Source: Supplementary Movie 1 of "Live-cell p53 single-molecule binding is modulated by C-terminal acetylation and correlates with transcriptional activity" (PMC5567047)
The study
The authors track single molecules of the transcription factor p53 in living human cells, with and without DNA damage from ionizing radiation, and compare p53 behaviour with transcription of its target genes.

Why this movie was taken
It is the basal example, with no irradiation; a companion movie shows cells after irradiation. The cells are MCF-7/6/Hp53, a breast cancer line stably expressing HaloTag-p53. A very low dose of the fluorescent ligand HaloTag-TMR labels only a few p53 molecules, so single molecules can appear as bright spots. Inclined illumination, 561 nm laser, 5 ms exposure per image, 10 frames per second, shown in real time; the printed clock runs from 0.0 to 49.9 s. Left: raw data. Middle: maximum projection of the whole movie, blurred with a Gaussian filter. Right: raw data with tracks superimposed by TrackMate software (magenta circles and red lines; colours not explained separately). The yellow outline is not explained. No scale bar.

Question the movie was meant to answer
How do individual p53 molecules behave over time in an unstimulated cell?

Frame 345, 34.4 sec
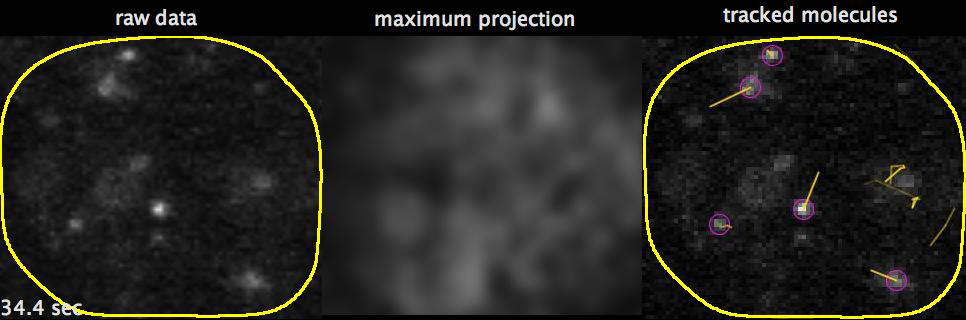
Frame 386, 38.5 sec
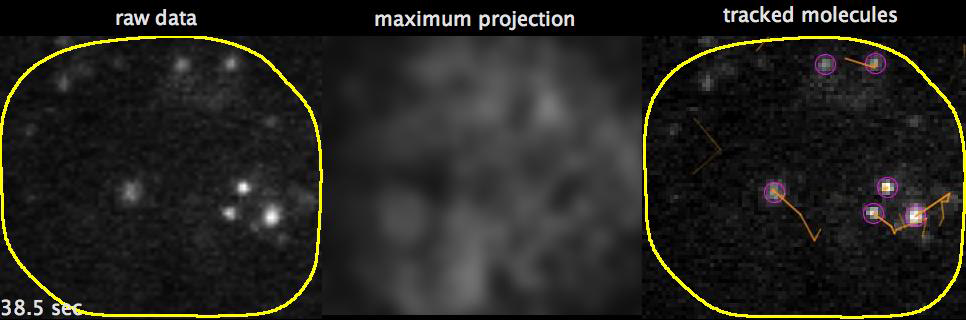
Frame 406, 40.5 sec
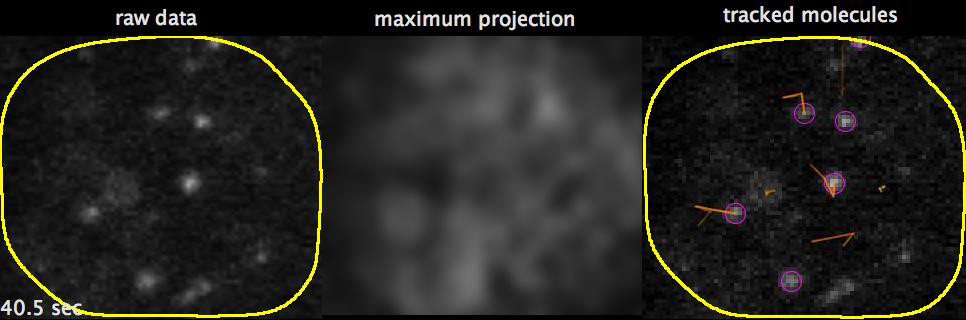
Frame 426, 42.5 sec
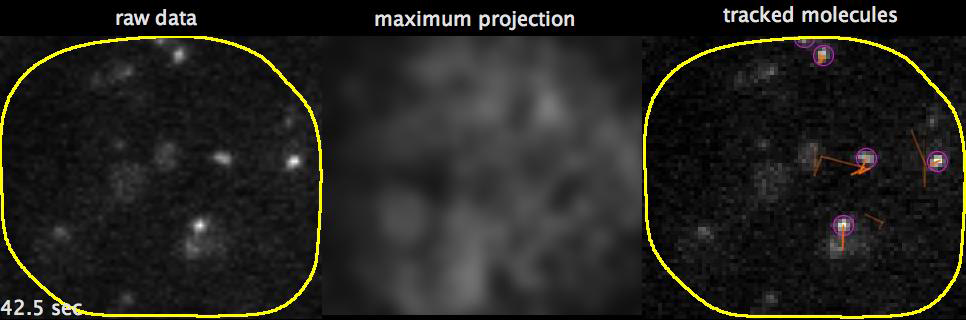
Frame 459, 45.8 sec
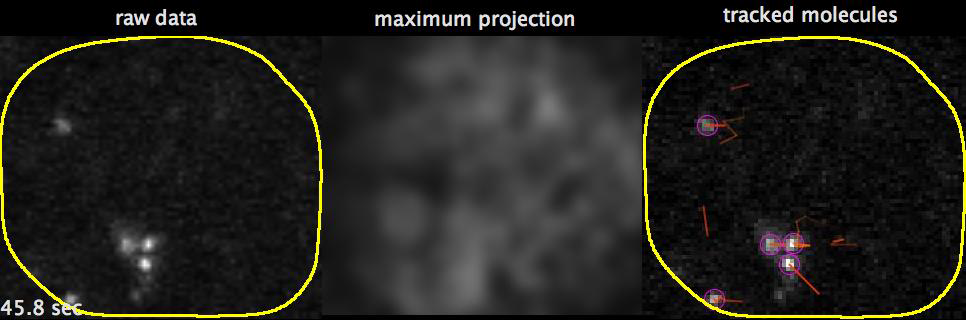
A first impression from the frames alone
Held p53 goes in and out of focus while another held p53 stays sharp. Seen in frames: the left-of-centre spot keeps its lateral place while turning sharp, blurred (38.0-38.3 s), sharp, then blurred again from 40.4 s. The right-of-centre spot stays compact through 38.5 s and on to 40.3 s. The first blur therefore cannot be explained by a whole-cell focus shift. Inference: local chromatin may carry p53 up and down over about a second, or several copies at different depths may exchange at one site. Axial chromatin motion would end tracks artificially and bias residence times downward, and could itself be informative about local chromatin mobility.

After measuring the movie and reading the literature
A wandering p53 molecule leaves and re-enters focus
In one event, one p53 spot visible for 6.5 seconds repeatedly blurred and sharpened while two other spots stayed sharp, but it also wandered sideways, so slow three-dimensional movement is a likelier cause than a pinned molecule carried up and down.

First, what is missing: this is one event in one cell, the movie has no signed depth and no chromatin marker, and no clean second example was found in the five other movies. The cause and any DNA contact are therefore untested.

A few labelled p53 molecules in an unirradiated breast cancer nucleus are imaged in 5 ms flashes ten times a second. The first reader saw one spot left of centre blur and sharpen while another stayed sharp, and proposed that chromatin carries held p53 up and down, or that copies exchange.

The focus changes are real. The left spot is followable in all 65 frames from 367 to 431. At fixed flux its width about doubles at 382-384, recovers, then rises two- to threefold at 405-407 and 414-431, except for one sharp frame, 428. Its light vanishes in one frame at 432. Two of two control spots stay sharp, one until 404 and one from 412 to 441, so focus drift is excluded. The overlay's circle is missing in 22 of 25 strongly blurred frames.

"Held" is what fails. The left spot's mean squared displacement in sharp frames grows from 0.033 um2 at 0.1 s to 0.56 um2 at 2 s; the right spot's goes from 0.012 to 0.021. Its apparent diffusion coefficient, 0.03-0.13 um2/s, falls between the paper's bound (0.014) and slow (0.29) classes. A simulated PSF suggests about half a micrometre of defocus, with no axial movement beyond the lateral movement, but the depth is unsigned and compressed. Slow three-dimensional movement is sufficient; I put it at about 60%.

Several measurements go against this. Flux is about 1.4-fold higher when blurred, neighbours overlap at 387-388 and 407-413, and the spot is fairly confined in 389-404, so exchange (15%) and axial carriage of bound p53 (15%) remain. The one uncertain repeat, Movie 2 frames 84-120, is laterally still. Across listed tracks, frequent blur occurs in 6 of 32 still and 10 of 25 mobile ones, a weak difference. Lateral movement exceeds published H2B about 6-10-fold, but in different cells.

The paper corrects bound fractions for escape from a 1.5 um slice and warns of truncated tracks; it does not describe this excursion in what I opened. Depth-of-field bias and slow compact p53 exploration are known. Only one illustrative trajectory is new. Bias of the published residence times is untested, because that analysis used kymographs and discards particles that move too far.

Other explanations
1) Tightly bound p53 carried axially by local chromatin: about 15% (raised). For: confined in 389-404; Movie 2 candidate is laterally still; 6 of 32 still tracks blur often, though at least one of these (main 454-500) proved dim and crowded. Against: lateral MSD at 0.5 s, 0.08-0.14 um2, is about 6-10 times the ~0.013 um2 at 0.6 s of H2B (other cells). No H2B control in this cell.
2) Several molecules exchanging at one site: about 15%. For: flux about 1.4-fold higher when blurred; neighbours at 387-388 and 407-413 could hide a hand-over; 428 could be a swap. Against: no doubling at 428 (26, versus about 32 when blurred), loss in one frame. The first blur (381-384) and recovery precede 407-413.
3) Molecule on a moving non-chromatin structure (envelope, cytoplasm above or below): about 5%; no marker.
4) Stage or whole-cell focus shift: <2%; 2 of 2 controls stay sharp.
5) Display artefact or blinking: <2%; fluorescence persists through the blur.
6) Free-diffusion motion blur: <2%; 5 ms exposure, and free p53 would leave the site within 0.1 s (inference).

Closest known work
Nearest opened: PMC4640500 (passages): molecules leaving a limited depth of field (measured 750 nm) bias apparent fractions of glucocorticoid receptor. Same principle; differs in protein and concerns populations. What is left as new is only one illustrated p53 trajectory.
PMC5567047 (source, passages opened): same movie, mobility classes and escape correction for fractions; no individual axial excursion.
PMC10575952 (passages): p53 alternates fast diffusion with slow, compact sampling of dense chromatin; a natural class for this spot, no axial trajectory in the passages read.
PMC10954219 (passages): two low-mobility chromatin states, H2B MSD ~0.013 um2 at 0.6 s, explicit 2D limits; H2B and steroid receptors.
PMC10643137 (passages): true 3D tracking of NuRD and enhancers in a 4 um slice.
PMC4630642 (abstract only): 3D tracking from out-of-focus patterns.

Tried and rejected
Whole-field focus shift: rejected with two controls. Exchange: flux shows no doubling at 428, but 387-388 and 407-413 are unresolved and blurred flux is about 1.4-fold high. Free-flux Gaussian fits overestimated blurred spots, so fixed-flux widths and apertures were used. Raw tracker output contained static clock text, then masked. Correlation of lateral mobility with blur across tracks was weak and inconsistent (0.05, 0.33, 0.80, 0.35, 0.25, 0.32) and is not used as support. Main 454-500, flagged still and blurred, was dim and crowded. Correction to my first draft: the 301-frame always-sharp spot is in Movie 5, not Movie 6; and Movie 5 also has three laterally still tracks with 23-50% blurred frames, so 'still spots stay sharp' is not claimed.

